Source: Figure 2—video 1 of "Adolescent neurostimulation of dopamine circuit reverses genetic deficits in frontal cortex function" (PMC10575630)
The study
The authors use mice carrying mutations in Arc or Disc1 to study the dopamine input from the midbrain to the frontal cortex, the activity of frontal cortical neurons, and behaviour in a Y-maze, where a mouse freely chooses which of three arms to enter.

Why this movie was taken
It shows the recording method and an example of raw data. Left: behavioural video of one freely moving adult mouse in a three-arm Y-maze (arms 45 cm long, 8 cm wide). Right: simultaneously recorded calcium movie (ΔF/F, greyscale; brighter presumably means higher calcium) of superficial-layer neurons in the M2 frontal cortex, expressing GCaMP6s from a virus and imaged through a head-attached miniaturized microscope placed above the brain surface. Images were acquired at 30 Hz over a full field of about 900 × 600 µm; sessions lasted 8 min. The genotype of this mouse, the playback speed, any cropping and the time covered are not stated. There is no printed clock or scale bar.

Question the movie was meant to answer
What do M2 neurons do while a mouse moves through the maze, and does their activity relate to where it is?

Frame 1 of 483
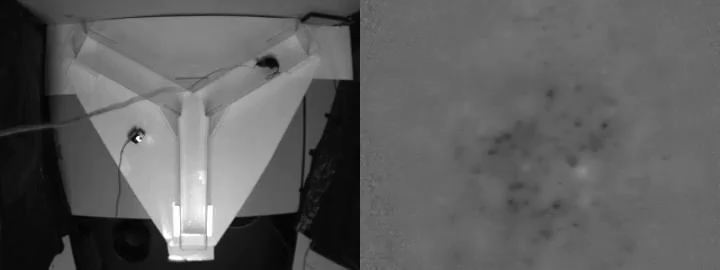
The recorded system is a patch of superficial M2, a frontal area whose neurons, in other rodent work, carry information about an upcoming choice and are needed to adapt it (PMC7343391). Its neurons receive glutamatergic input from cortex and thalamus and dopamine input from the midbrain, which is much denser here than in visual cortex (PMC12381247) and can tune their excitability; this input is the pathway the Arc and Disc1 study examines. When a neuron fires, calcium enters through voltage-gated channels and binds GCaMP6s, which brightens within a few hundred milliseconds and fades over a second or so (virally expressed GCaMP6s: mean half-decay from about 0.5 s to 1.8 s, depending on area and task, PMC4177405), so each flash is a slow, smoothed report of a spike burst. The maze lets the mouse choose arms freely, so the experiment can ask whether this firing follows its position, such as nearing the junction where it must choose.

At this moment the mouse is in the outer half of one arm, away from the junction, and M2 is mostly quiet. Scattered soma-sized spots are darker than their surroundings, probably neurons below their own reference fluorescence because they fire at other times, so they are silent rather than absent or inhibited. One diffuse bright spot suggests a modestly active cell, perhaps out of focus, or local neuropil. A single frame cannot show whether this quiet belongs to the arm, to movement or to chance.

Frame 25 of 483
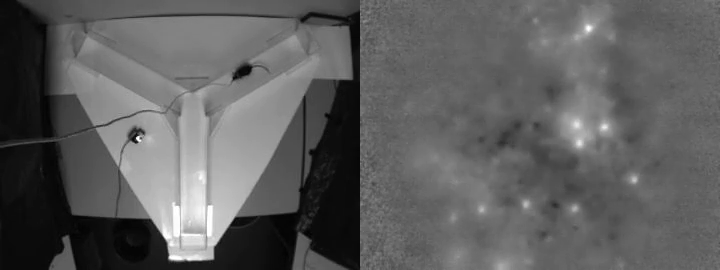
M2 has switched from quiet to a sparse, staggered burst of activity as the mouse advances along the arm with its head toward the junction. Two groups of neurons and a bright single cell light up first, as the mouse moves inward. It then almost stops partway along the arm, yet more neurons join: one to the side, then two tightly neighbouring cells, while some early responders fade. Separate onsets in neighbouring cells argue against head motion or a blood-flow change as the main cause. The broader glow is probably neuropil calcium mixed with out-of-focus light.

The bright single cell lit up where a dark spot had been, supporting the idea that such spots are silent neurons able to fire.

Shared cortical or thalamic drive plus local recurrent excitation could recruit cells in this order, and lingering GCaMP6s signal makes successive bursts overlap. Approach to the junction, starting to move and pausing coincide here, so one pass cannot tell which matters.

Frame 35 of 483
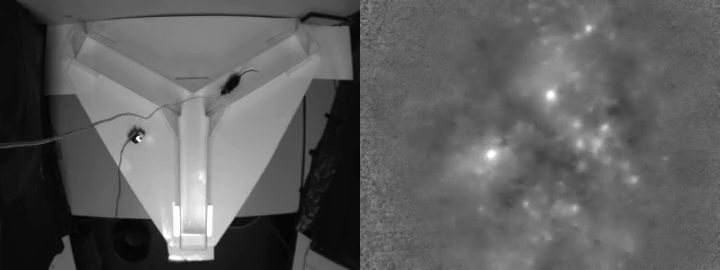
M2 hands its activity from one set of neurons to another as the mouse, after nearly stopping, turns its body and edges on toward the junction. At first the earlier cells mainly fade, with no new strong onsets, as expected once spiking slows, pumps and exchangers clear calcium, and GCaMP6s slowly releases it. Then two well-separated neurons, dim during the first burst, brighten together and keep rising, while smaller spots appear beside the fading cluster.

Their joint rise across untouched tissue suggests shared input, perhaps thalamic or long-range cortical, rather than activity spreading cell to cell. Around one of them, a diffuse glow builds before the soma stands out, which could be dendritic and local axonal calcium or out-of-focus cells. Several dark spots also weaken, through modest activity of their own or this added haze.

The second group's onset roughly accompanies renewed advance, so different neurons may mark different phases of the approach, but movement, turning and position still change together.

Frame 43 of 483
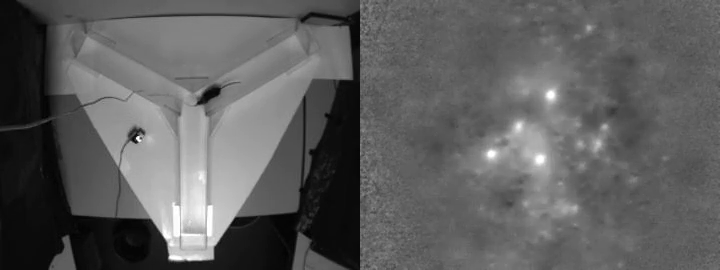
M2 recruits a third set of neurons as the mouse resumes its advance and brings its head to the junction, where it must choose an arm. The pair from the previous burst stays at or near the display's upper limit throughout, so both cells are probably still spiking, although finer rises or falls cannot be read there. Between them one neuron brightens and levels off; a second starts slightly later and climbs until it is among the brightest cells. Its climb suggests sustained or repeated spiking, each spike adding calcium before GCaMP6s has released the last. Meanwhile the first-burst cells fade, while small cells beside them peak and only begin to ease.

The tissue between the new cells brightens before the second soma peaks, probably from calcium in active dendrites and axons, plus out-of-focus cells. Its curved edge may be a blood vessel blocking light.

Staggered onsets in close neighbours could reflect shared input with different thresholds, or local excitation. Junction arrival is a candidate trigger, but the onsets begin while the mouse is still approaching, so anticipation or renewed movement fits equally well.

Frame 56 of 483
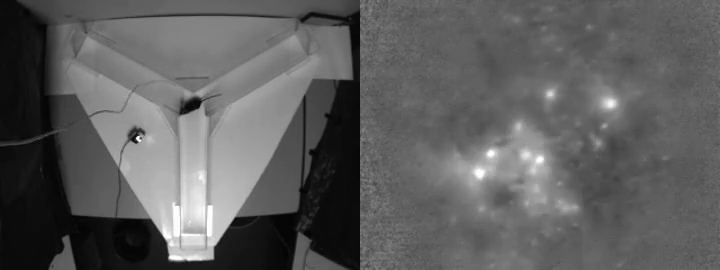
M2 brings in a fourth set of neurons once the mouse's whole body has entered the junction, where its head hardly advances while its body draws in behind. At first no new strong soma appears. The topmost neuron of the earlier pair slowly dims, and of the two third-set cells the earlier one fades by about a third while the brighter one stays at the display's upper limit. Tissue beside that bright cell lights up in a patch with several small spots, probably neuropil plus weakly active or out-of-focus cells.

Then a neuron off to one side begins to climb. Only when it is well up does a neuron far across the field switch on abruptly, and a close neighbour of the brightest third-set cell follows almost at once. The abrupt rises suggest spike bursts. Near-coincident onsets so far apart again favour shared input, possibly cortical or thalamic. Dopamine could adjust their responsiveness, but this recording cannot show it.

Unlike the third set, these neurons start after arrival, so they could signal occupying the junction, the upcoming choice or the change in posture. The mouse has not yet committed to an arm, and only repeated passes could separate these.

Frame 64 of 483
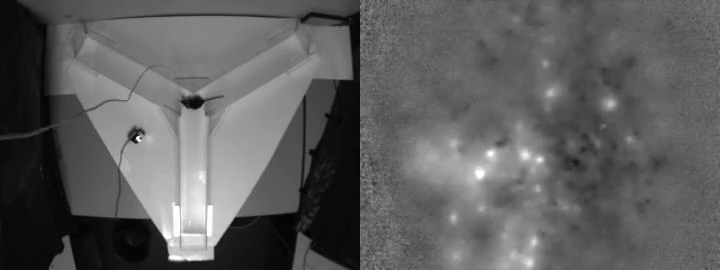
M2 shifts its activity to new tissue as the mouse, still in the junction, swings its body round, apparently from facing one arm toward another. First the fourth-set neuron beside the brightest third-set cell climbs to its peak and then holds most of it. The third-set cell keeps its contrast, and the fourth-set neuron at the side stays at the display's upper limit, probably through continued spiking. The topmost neuron of the earlier pair loses about a third of its contrast but remains distinct. Then, as the turn proceeds, a cluster of somata lights up within a broad glow at one edge of the field, with isolated cells elsewhere, and a diffuse patch strengthens to the side. Such glows probably combine neuropil calcium and deeper cells.

Meanwhile the opposite region darkens and many soma-sized dark spots stand out. Those neurons may be quiet now that the overlying haze has receded. Active inhibition is possible but unproven: every displayed frame has the same average brightness, so strong glows elsewhere push quiet tissue darker. Bright somata stay in place, so a shift of the whole field is unlikely.

Turning is now a candidate correlate, alongside choosing the next arm.

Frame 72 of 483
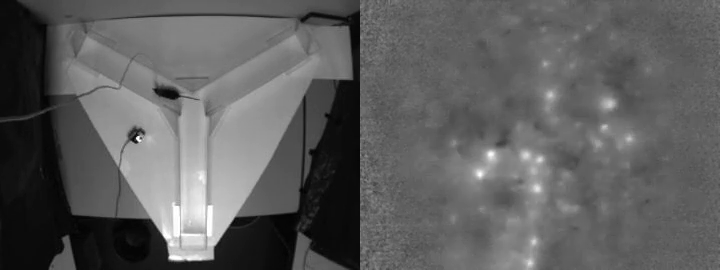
M2 moves out of its turning-phase pattern as the mouse commits to an arm, completing the turn and walking out of the junction. Early in the departure, one neuron below the central pair brightens quickly and stays high, probably through sustained spiking, and a few small cells appear far across the field. The diffuse patch and the edge cluster's glow then recede, as expected if their drive falls and calcium is cleared. The neuron that was brightest during the turn dims only slightly and stands out more as the haze around it clears, and several other somata also remain bright, so the handover is partial.

Once the mouse is inside the arm, the darkened region recovers and two small groups of somata light up there. Its dark spots fade with the broad background, which favours returning neuropil haze or a baseline or focus shift over many silent cells firing at once.

The glows' decline after the turn is consistent with a link to turning, while the late cells could reflect arm entry, heading or locomotion.

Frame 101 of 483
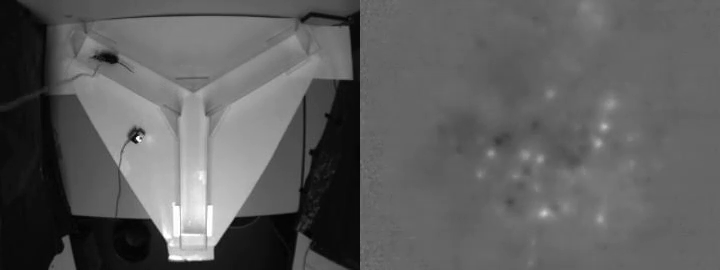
M2 fires one strong local burst just after arm entry, then quiets as the mouse walks outward. While the mouse has barely moved on from the entry, two neighbouring neurons and smaller cells around them flare within a shared glow, suggesting common or mutually excitatory input plus active neuropil. The glow fades first, whereas the two somata dim slowly, through GCaMP6s decay, continued weak spiking or both; unknown playback speed prevents separating these.

As the mouse speeds up along the arm, new recruitment is sparse. One small cell brightens briefly among the older group, then a neuron farther off peaks and fades, and another follows nearby. The older cells decline together and soma-sized dark spots return, as expected if fewer neurons are firing and haze recedes. At the end, a diffuse patch begins to brighten at the field's edge.

More activity near the junction than in the outer arm echoes the quiet start, but locomotion is clearly not sufficient to keep these cells active. Position, elapsed time since the turn and heading remain confounded.

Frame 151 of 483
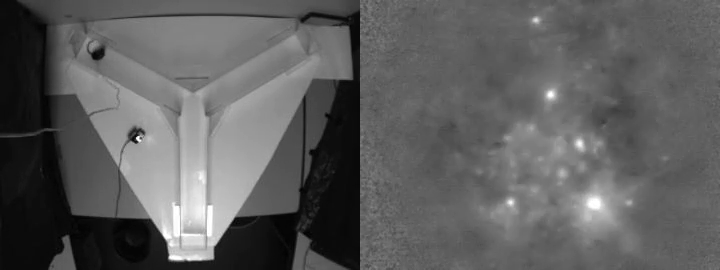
M2 goes from a few solo bursts to its broadest activation since leaving the junction while the mouse reaches the arm's closed end, stops travelling and turns its body, finally curling tightly. As it nears the end, one central neuron flares from a barely raised baseline, then dims slowly; the older cells fade. With the mouse at the end, a neuron off to one side lights up. As the mouse curls, the topmost neuron of the pair that fired during the first approach to the junction, which had sunk to background, fires again just as strongly, showing that a neuron can take part in different behavioural phases.

Then many somata across the field brighten within a shared haze, one intensely, suggesting a common excitatory input plus neuropil calcium. Grainier edges hint at a baseline or motion contribution, but the discrete bright cells argue for real firing.

This weakens my suggestion that activity is concentrated near the junction. Travel along the arm is not required; turning, posture, possible grooming or preparing to return are candidates.

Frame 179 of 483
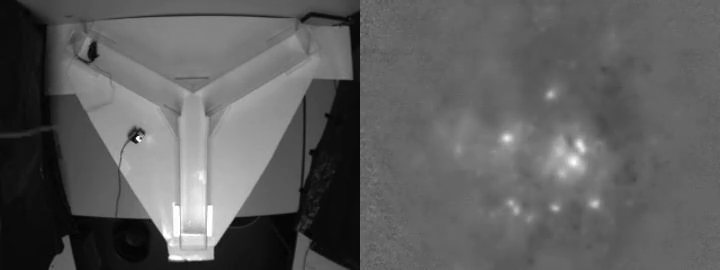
M2 completes its broad burst, falls quiet while the mouse stays at the arm's end, then starts a new local burst. As the mouse uncurls, the glow around the most intense neuron shrinks first, while its soma stays at the display's upper limit and dims only later. A central group climbs to its peak and a few cells below it join slightly later, so the burst is staggered rather than one synchronous event.

With the mouse then nearly still, no strong new onsets appear and the active somata fade together, as expected when spiking drops and calcium is cleared. Haze and edge grain vanish with them, so part of that broad brightening may have been motion or a whole-field baseline change; the somata that persist were probably truly active.

Then, with the mouse barely travelling, a central neuron flares exactly where a dark spot had just stood, again showing such spots can be silent cells. A neuron to the side re-brightens alongside it, with surrounding neuropil glow. Shared input is likely; a small posture change or preparing to return could drive it, but internally generated activity fits too.

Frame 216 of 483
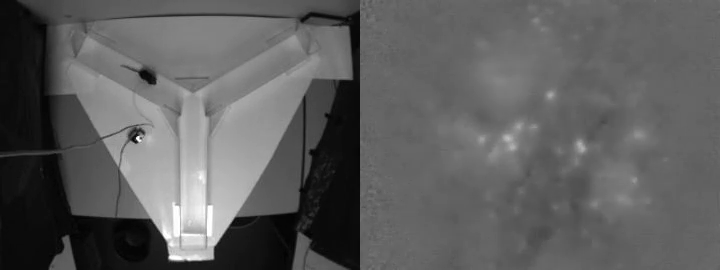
M2 builds a second broad burst as the mouse turns round at the arm's end, then winds it down as the mouse walks back toward the junction. The central cluster starts to dim unevenly: its lower neuron fades first, while the upper one stays bright into the departure, probably through continued spiking. During the turn, neurons beside the re-brightened side cell join within a shared glow, and scattered somata appear elsewhere, again suggesting common excitatory input with local recruitment.

Once the mouse is walking inward, most somata and haze fade together, as expected when drive falls and calcium is cleared. A small cell at one side brightens briefly within a new diffuse patch, and another patch appears later without a clear soma, perhaps neuropil or deeper cells.

Activity rose before travel and fell during it, strengthening turning or preparing to leave as candidates over walking itself. Edge grain returns with the turn, however, so motion or a baseline shift may inflate the haze.

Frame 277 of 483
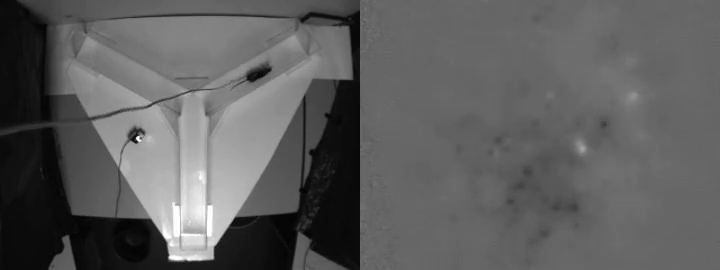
M2 settles into sparse firing as the mouse walks inward and stops one body length short of the junction, then gives a small, staggered burst as it sets off across. The old clusters and haze fade first and soma-sized dark spots return, as expected when drive falls. While the mouse waits at the arm's inner end and bends across it with its head at the wall, the cortex stays almost silent; one small cell brightens briefly.

As the mouse straightens and faces the junction, the central neuron, which had dimmed, flares again and stays well above background through the crossing, probably through repeated spiking or slow decay. An adjacent dark spot stays dark throughout, so this response is cell-specific. A distant side neuron switches on abruptly as the head reaches the junction, and on arm entry a few cells of the old side group flicker on. All then weaken as the mouse walks outward.

The earlier slow visit, with its pause and turn inside the junction, recruited far more cells. Here a pause and a turn just outside it came with quiet and the crossing with only a few cells, so neither junction position nor hesitating near it is sufficient for broad activity. The route, the choice being made or trial-to-trial variability remain possible.

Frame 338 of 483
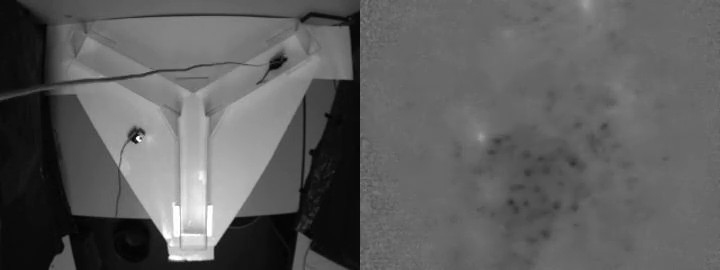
M2 drops into its quietest stretch so far in this arm visit as the mouse stops travelling partway out, turns its body across the arm toward the wall, then swings back to face the arm's end. The central neuron that stayed high through the crossing dims, briefly recovers, then fades into the background, while the distant side neuron also fades. The brief dip may be a focus shift, since the soma blurs.

As the mouse reorients, a neuron on the opposite side flares within a broad glow. The glow recedes first and the soma lingers, as when local neuropil activity stops while GCaMP6s unbinds slowly. Two isolated spots then brighten weakly in turn near the field's edge.

Meanwhile dozens of soma-sized dark spots emerge, probably silent neurons seen through less haze. The whole field darkens and recovers with them, which fits a baseline shift or a general loss of ongoing firing better than inhibition of selected cells.

Pausing and reorienting here recruit only a few cells, as they did at the inner end of the other arm, so neither is sufficient for the earlier broad bursts. A full reversal, curling or internal state remain candidates.

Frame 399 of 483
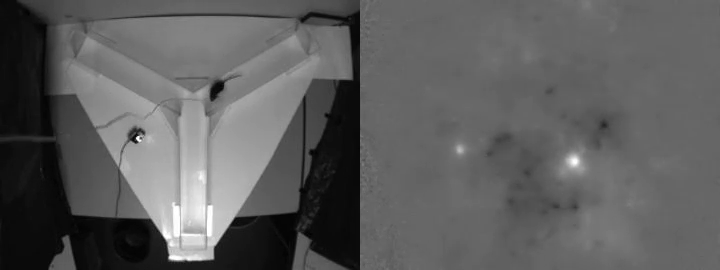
M2 passes through its deepest quiet, then fires a compact burst as the mouse reverses partway along the arm and heads back toward the junction. While the mouse is still paused and starting to turn, an isolated neuron and then another cell within a glow brighten, and dark spots deepen together. The fine pattern at the field's edge also returns, but inverted relative to the bursts, so the whole field is at its lowest; that fits widespread silence or a baseline shift, and does not show coordinated inhibition.

As the turn finishes, these spots fade. A side neuron flares as the head comes round to face inward, and shortly after, just before the mouse sets off, a central neuron flares with close neighbours, suggesting shared input plus local recruitment. The central soma occupies a former dark spot, while nearby ones stay dark, so its firing is cell-specific. The side cell dims first; the central neuron stays at the display's upper limit into the walk and remains bright near the junction, probably through repeated spiking.

This central neuron is the one that flared at the other arm's end before the first return. Firing at both reversals supports reversal or preparing to return as a correlate, without needing the closed end. Yet recruitment is narrower than in the earlier broad bursts, so reversal alone does not set their size.

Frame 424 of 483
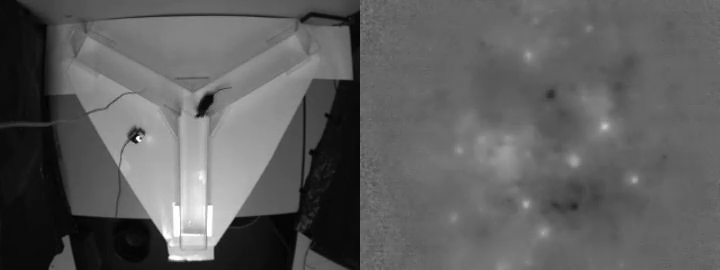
M2 moves from a fading reversal burst to a broad, staggered recruitment as the mouse slows at the mouth of the junction, bends its body and edges in with its head toward the lower arm. At first the central and side neurons dim slowly with no strong new onsets, as expected when spiking falls and calcium is cleared. Then, with the mouse hardly advancing, two well-separated neurons and a diffuse patch brighten. A soma emerges as that patch recedes, and another cell joins near the lower neuron.

Finally, a neuron flares exactly where a persistent dark spot stood, while neuropil-like glow covers the dark group opposite. Other spots stay dark, so recruitment is selective. Shared input reaching cells with different thresholds could explain the stagger.

Several of these cells, including the dark-spot neuron that led the first burst and the side cell that followed it, also fired when the mouse first approached the junction from this same arm, though the order differs. This slow entry recruits more cells than the crossing from the other arm. Hesitation alone does not explain that, because the mouse also paused and turned just before that crossing with M2 almost silent; the arm of origin, the route about to be taken or internal state fit as well. The mouse has not yet committed.

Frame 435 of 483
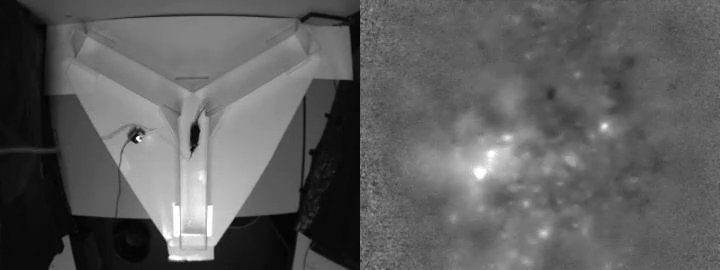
M2 concentrates its firing in one local cluster as the mouse commits to the lower arm and moves inside. As its head enters, two neighbouring neurons flare rapidly within the side patch that was only hazy before, so that haze probably included early neuropil activity or cells just starting to fire. They stay bright through the entry, suggesting continued spiking. Once most of the mouse's body is in the arm, a third neuron beside them switches on and becomes the brightest. One of the first two belonged to the pair that fired during the first approach, and the third had switched on during that first junction visit; the pair's other member stays dark this time, so the repeat is partial. Shared input with different thresholds, or local excitation, could produce the sequence.

Elsewhere, the bright neuron across the field stays high, and a diffuse patch above the cluster rises and recedes without a clear soma. Late on, many small spots appear together with stronger edge grain, so motion or a baseline shift may explain part of that texture.

The first arm entry also brought a local burst, making commitment or entry a candidate correlate, but the onset again overlaps renewed movement.

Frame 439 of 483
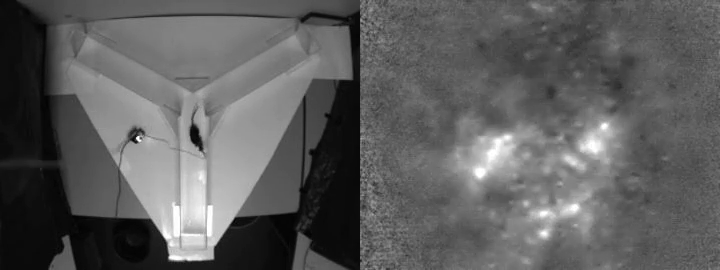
M2 widens its firing from one local cluster to several separate groups just inside the lower arm, where the mouse hardly advances and bends its head toward one wall. The side cluster stays at the display's upper limit, and the gap between its cells fills as another neighbour strengthens. One neuron below the centre starts first, then a partner beside it follows. Across the field, tissue next to the already bright neuron rises from faint haze into an intense soma-sized patch, and an elongated central spot, perhaps two adjoining cells, also brightens.

These overlapping rises in separated groups again suggest shared excitatory input, with local recurrent excitation possibly recruiting neighbours; the surrounding glow is probably neuropil calcium. The persistent dark spot stays dark, so recruitment remains selective. The opposite region darkens meanwhile, which need not mean inhibition, because every displayed frame has the same average brightness and strong glow elsewhere pushes quiet tissue darker.

Because the activity grows after entry with little travel, the act of crossing into the arm is not its only plausible correlate: slowing, head turning or a delayed entry-related response also fit.

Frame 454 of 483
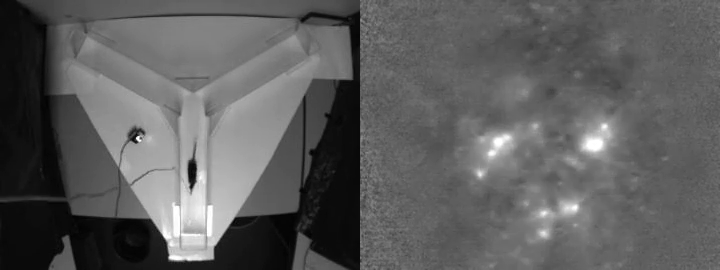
M2 finishes its entry burst and begins to wind down as the mouse straightens and walks outward along the lower arm. Recruitment peaks first: while the mouse is still setting off, the intense patch across the field reaches the display's upper limit and is at its widest, and the side cluster and the pair below the centre are at or near that limit too. As the walk proper begins, the side cluster's outermost neuron, formerly its brightest, dims clearly, while the others there hold on, so the groups overlap almost fully and only single cells drop out early.

As the walk continues, the surrounding glow recedes before the somata, leaving individual cells sharper. Neuropil calcium probably drops as shared drive falls, while the somata hold signal through slow GCaMP6s decay or some remaining spikes. The elongated central spot loses about half its contrast, and one small cell faintly emerges beside the side cluster. The dark region opposite also returns toward background along with weaker edge grain, favouring a baseline change over release from inhibition.

The burst wanes during this outward stretch, as in the other two arms, so steady locomotion alone does not sustain it; position and time since entry remain confounded.

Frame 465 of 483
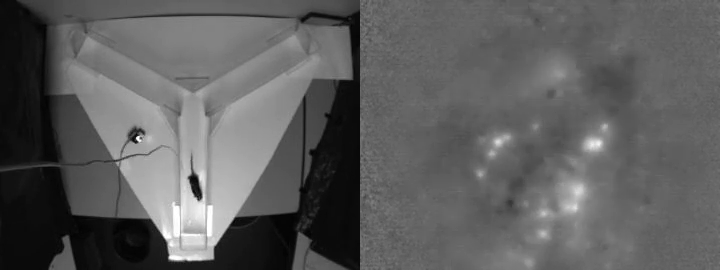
M2 hands its fading entry burst over to a new local site as the mouse nearly stops partway along the lower arm and angles its body toward one wall. As it slows, tissue just above the right-hand member of the pair below the centre brightens first as a diffuse patch. A soma-like core then stands out within it and stays bright while the body tilts, suggesting early neuropil input followed by sustained spiking in one or a few cells.

The side cluster keeps fading. The neuron across the field holds near its peak longer, then dims, so its drive probably outlasted the cluster's. Late on, another diffuse patch rises beyond the persistent dark spot, which stays dark. Tissue beside that patch and below the side cluster darkens, more likely a baseline shift or receding haze than proven inhibition.

Edge grain weakens as the new site rises, so motion noise is an unlikely cause. Slowing or reorienting fits again, but recruitment remains local, as in the earlier mid-arm pause.

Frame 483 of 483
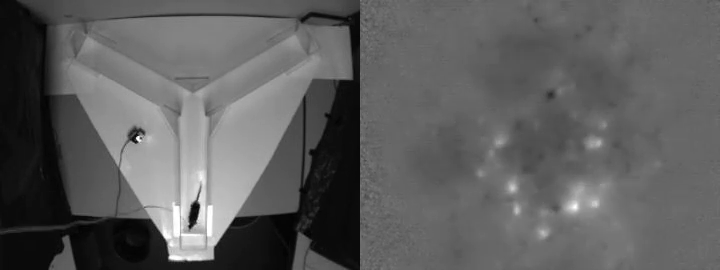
M2 replaces its fading entry activity with a compact, staggered burst as the mouse moves on outward and slows near the closed end of the lower arm. One neuron beside the right-hand member of the lower pair flares first; it is the same cell that fired most intensely while the mouse curled at the other arm's closed end. Next, that member becomes the brightest cell while a neuron below the side cluster switches on, again suggesting shared input reaching separated groups. Glow around the pair recedes before its somata, and a small cell lights up last, next to a former dark spot.

The core that appeared during the mid-arm slowing fades, so its firing probably stopped, while the side cluster and the neuron across the field continue to dim. The patch beyond the persistent dark spot vanishes and that spot deepens as the area darkens, more likely lost haze or a baseline shift than inhibition.

These onsets accompany outward travel, so walking outward does not by itself silence M2. The returning neuron makes nearness to a closed end a candidate, but at the first end it fired only well after the mouse had arrived, and two examples cannot separate position from movement and internal state.

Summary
Superficial M2 neurons combine cortical and thalamic excitation with local recurrent input, under dopamine modulation. Their spiking admits calcium, which GCaMP6s reports slowly. Times are frame numbers, because playback speed is unknown.

M2 was nearly quiet with the mouse in the first arm (frame 1). Staggered sets of neurons then fired during approach, junction arrival and turning (25–64). Activity changed hands at arm entry and became sparse during the outward walk (72–101). At the closed end, broad bursts accompanied curling and turning around (about 146–200), then faded on the return. A pause with a turn just short of the junction was almost silent (about 225–245), and the crossing into the starting arm recruited few cells (245–277). A pause there was quiet too (338), reaching the deepest quiet at about 345–361, and a mid-arm reversal brought a compact burst (371–399). Slow re-entry to the junction and entry into the lower arm recruited many groups (412–454). Small local bursts continued toward that arm's end (465–483).

Activity was therefore sparse and constantly reassigned, probably through shared input with local recruitment. Most sites that were dark in the deepest quiet lit up at some other time (30 of 37), so dark spots are mainly silent neurons. Whole-field brightness also rose and fell with the bursts, so the size of the haze should not be trusted.

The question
Partly. The movie clearly shows that M2 neurons fire in sparse, changing groups as the mouse explores, often around turning, slowing, entering an arm or reversing (25–72, 146–200, 371–399, 412–439).

It does not establish a relation to place. Of 48 bright sites followed, 25 started firing during the first approach and slow junction visit (1–66), 24 during the slow re-entry and arm entry from the same starting arm (411–450), but only 2 during the crossing from the other arm (244–277) and 1 during the pause before it. Fourteen sites took part in both slow visits, about what random draws would give, so a dedicated junction group is not shown. Single cells hint at more: one central neuron flared around both reversals (175 and 377, and more weakly at 439), and another near two arm ends (147 and 470). Few visits, with position, movement and time entangled, can neither confirm nor exclude position-related cells. Genotype and dopamine effects cannot be judged.

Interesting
1. One neuron changes its participation. It is dark at frame 1, fires with a distant partner on the first approach (from 30), fires again at the arm's end (from 139), then is dark from about 300 to the end. On the second approach from the same arm its partner fires without it (424). It may prefer particular routes or actions, or vary with internal state. I am fairly sure of the change, unsure of its cause. Test: track registered cells over many visits, sorted by arm, heading and turn direction.

2. Distant neurons often brighten together, and some somata emerge from an earlier glow (424–435, 465). In striatal cholinergic interneurons, neuropil glow also preceded somatic events and faded faster, and in slices their dendritic calcium came from spikes rather than from synaptic input alone (PMC6338468). The glow here may therefore be summed firing of many unseen cells rather than input arriving early. Confidence is low to moderate, since out-of-focus light and baseline shifts also produce haze. Test: image input axons and soma-targeted GCaMP together under two-photon, then silence thalamic input.

3. Pausing and reorienting recruited very different numbers of cells (many at 146–195, almost none at 225–245, few at 278–338). Arousal, posture or deliberation could set burst size. Confidence is low, from single examples. Test: combine pose tracking and pupil or dopamine-sensor recording with many matched pauses, correcting for motion.

